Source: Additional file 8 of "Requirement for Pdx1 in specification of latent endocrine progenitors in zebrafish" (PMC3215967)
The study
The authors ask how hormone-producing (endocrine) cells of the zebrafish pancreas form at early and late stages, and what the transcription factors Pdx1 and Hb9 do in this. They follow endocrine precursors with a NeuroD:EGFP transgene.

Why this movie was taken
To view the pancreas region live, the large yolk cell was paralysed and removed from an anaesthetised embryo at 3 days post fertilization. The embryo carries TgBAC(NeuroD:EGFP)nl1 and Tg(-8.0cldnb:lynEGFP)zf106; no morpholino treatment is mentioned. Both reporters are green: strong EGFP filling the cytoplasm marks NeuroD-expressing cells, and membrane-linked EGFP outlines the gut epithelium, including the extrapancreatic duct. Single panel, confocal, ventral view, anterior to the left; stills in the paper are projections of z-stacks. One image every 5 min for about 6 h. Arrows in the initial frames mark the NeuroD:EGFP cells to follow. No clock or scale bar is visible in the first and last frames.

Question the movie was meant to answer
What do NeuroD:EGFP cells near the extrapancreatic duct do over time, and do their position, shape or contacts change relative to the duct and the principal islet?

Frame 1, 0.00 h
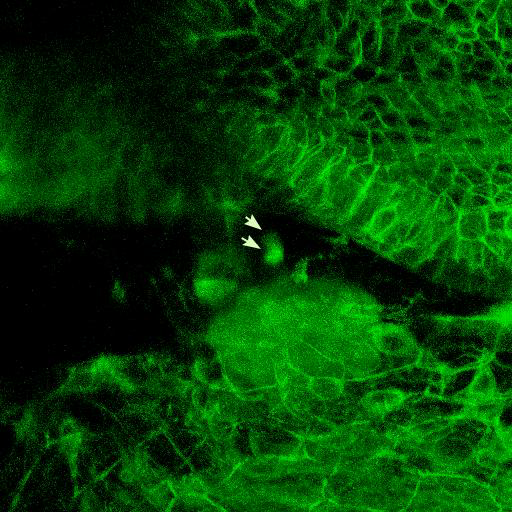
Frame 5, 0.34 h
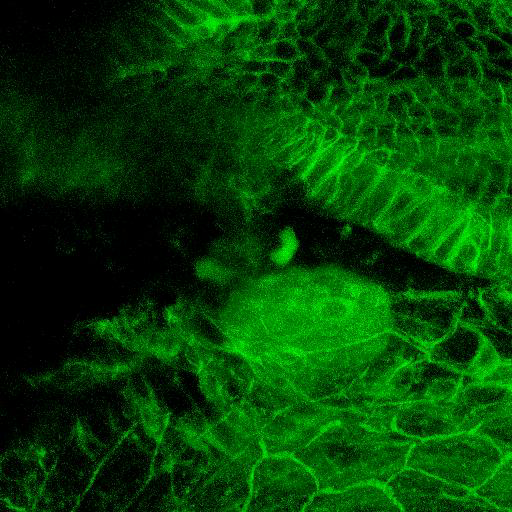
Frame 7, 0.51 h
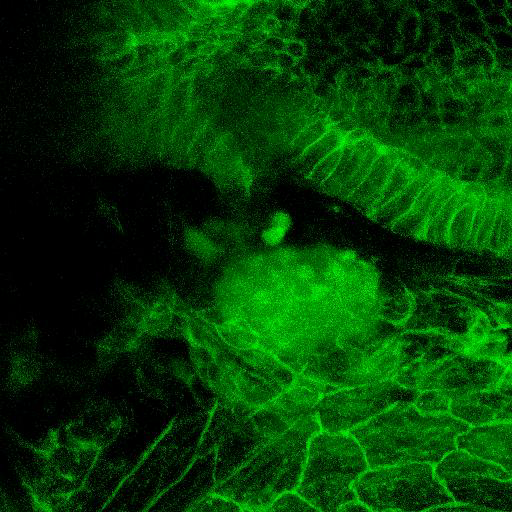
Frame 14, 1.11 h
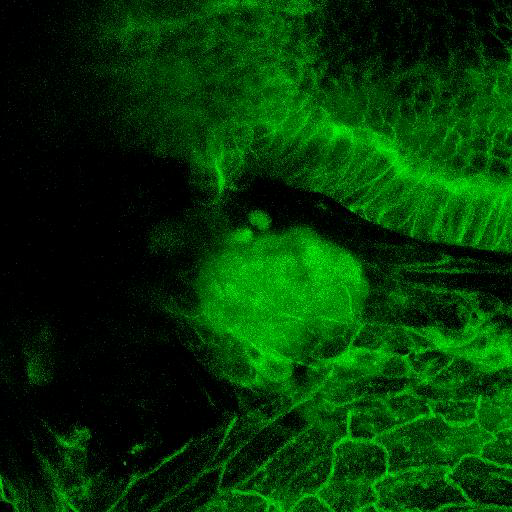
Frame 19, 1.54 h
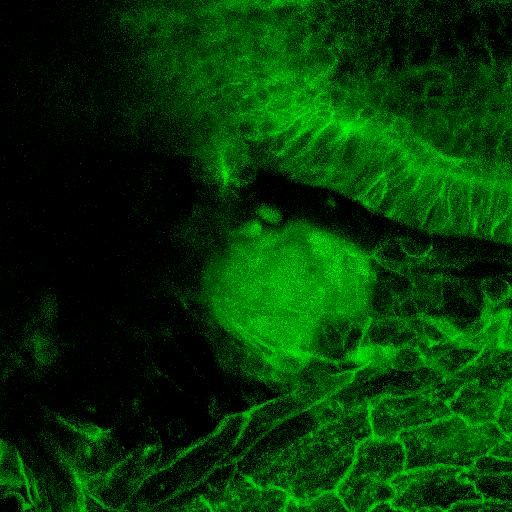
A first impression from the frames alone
The NeuroD pair passes through a dumbbell with a thinning waist before becoming two round bodies: separation of neighbours, or the end of a division?. Seen: the compact oval becomes a bean (0.34 h), then two lobes (0.51 h), then a dumbbell (0.69-0.86 h), then two small round bodies with a narrow dark gap (1.11 h). The nearer one then abuts the islet. The notes read this as loosened adhesion. Inference: a waist that narrows over about half an hour while both lobes round up also resembles late cytokinesis of one cell, or of a dividing precursor beside the other. The arrows mark two cells at the start, which favours two neighbours de-adhering. Established: cells that express NeuroD are usually taken as committed and dividing little, so a division here would matter for how late endocrine cells are amplified. If it is de-adhesion, it is the first step seen here of a precursor leaving its partner for the islet. A tilt of the pair could produce part of the sequence.

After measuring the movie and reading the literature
Paired pancreas cells reorient; division unproven
In one live zebrafish, a pair of hormone-cell precursors seems to pinch apart over about an hour, but two lobes of unequal brightness are already visible at the start, the gap partly fills in again, and a still in the paper that looks earlier shows two bodies, so two cells turning and loosening contact is more likely than one cell dividing, although the movie cannot exclude a division.

Second-wave endocrine precursors in the zebrafish leave the extrapancreatic duct and join the principal islet. The first reader saw the arrowed pair go from oval to dumbbell to two bodies and asked whether neighbours part or a cell finishes dividing. What would decide it, nuclei, a z-stack and a marked boundary, is absent, and the movie offered no mitosis as a positive control. Everything below concerns one pair in one embryo.

The sequence is in the pixels. The waist falls from 15-16.5 px (frames 5-7) to 8.5 px (13) and zero (14). The saddle falls from 0.93-0.98 of the dimmer lobe to 0.33 at frame 17, then climbs back to 0.73-0.83 by frames 26-30. A lasting separation is therefore not shown.

I first thought lobe spacing was flat. An independent two-lobe fit corrects this: 13.7-15.3 px at frames 1-4, rising to 21.8 px at frame 9, then 19.3-22.6 px while the gap opens. The early growth comes with a turn of the pair, a brighter upper lobe and an area rise from 396 to 668 px, while the surrounding view also shifts strongly. Tilt into view explains these together, but a dividing cell that elongates would also lengthen, so spacing no longer argues strongly against division. The later level spacing argues mildly against it.

Against division remain the two unequal lobes already present at frame 1, the lack of a rounded mitotic shape, and a Figure 4E still labelled T=0. That still matches no movie frame I compared and shows a dim and a bright body, at low resolution. That it comes earlier is inferred; the figure's labels do not fit the movie's clock. The authors name two cells, and EdU from 28 to 76 hpf marks a mean of 1.6 NeuroD:EGFP cells per embryo in 10 controls. Division is rare there, not impossible.

A purely optical gap is not favoured, since it opened in a steady view. My depth proxy was not significant over all frames. Real loosening of contact is plausible, but adhesion was not measured.

Zebrafish endocrine cells with changing shapes and narrow connections are known (PMC5818004); mouse progenitors divide endocrinogenically (PMC4364879). Left as new is only an undescribed waist and transient gap in this pair.

Verdict: two cells reorienting with some loosening or depth effect, about 80%; division of one cell about 10%. Interest is low.

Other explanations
The first two below are versions of the 80% reading.
1. Real change of shape with partial loss of contact (about 50%). For: steady view at frames 12-17; far body elongates; processes appear. Against: refilling; contact area not measured.
2. Tilt or changing plane with constant contact (about 30%). For: rotation, area growth, length growth, early view shifts, refilling. Against: gap opens in a steady view.
3. Late cytokinesis of one cell (about 10%). For: narrowing waist, two similar small bodies, spacing growing from about 15 to 22 px over frames 1-9, no nuclear marker. Against: unequal lobes at frame 1, no rounded mitotic shape at frames 1-4, two bodies in the T=0 still, level spacing during closure, low EdU. Unequal brightness is weak alone because depth changes it.
4. Division of one member beside the other (about 4%). No third bright body to frame 29; a dim round outline at frames 35-37 is unidentified.
5. Blebbing or death (about 6%). For: invasive yolk removal. Against: both bodies persist to about frame 29 with processes.

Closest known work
Nearest: PMC3215967 (opened): same movie and same two cells, said to move to the islet; late cells mainly post-mitotic. Left as new: only the waist and transient gap in this 1 pair, cause unknown.
PMC5818004 (opened, passages): zebrafish endocrine cells leaving the duct are motile, change shape, have narrow connections that broaden as cells coalesce; little proliferation in secondary islets at 6-8 dpf. Differs: later, mainly secondary or induced cells; coming together rather than parting.
PMC4364879 (opened, passages): symmetric endocrinogenic divisions of progenitors in mouse pancreas; differs in species and dividing cell type.
PMC3726459 (opened, passages): Ascl1b/Neurod1 in zebrafish endocrine fate; nothing on such divisions in what I read. PMC6039180 (opened, passages): neurons detaching from the islet; different cells.
PMC3798260 (search opening only): Aldh1/neurod cells next to the duct.

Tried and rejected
- "Lobe spacing is flat throughout", my first claim: rejected by the two-lobe fit; kept only for frames 9-16.
- Automatic centre refinement before frame 12: both points slid into the merged body.
- End-to-end length after frame 8: not usable, the near lobe merges with the islet.
- Two-lobe versus one-lobe fit as proof of two cells: not valid, a bean shape also favours two lobes.
- Depth proxy over all frames: no significant link; subset link is post hoc and both series drift.
- Rounded gut cell, frames 19-29, as a mitosis control: no clear division, so no positive control.
- Additional file 4 as a repeat: wrong stage and too dense.
- Size in micrometres: no reliable movie scale.

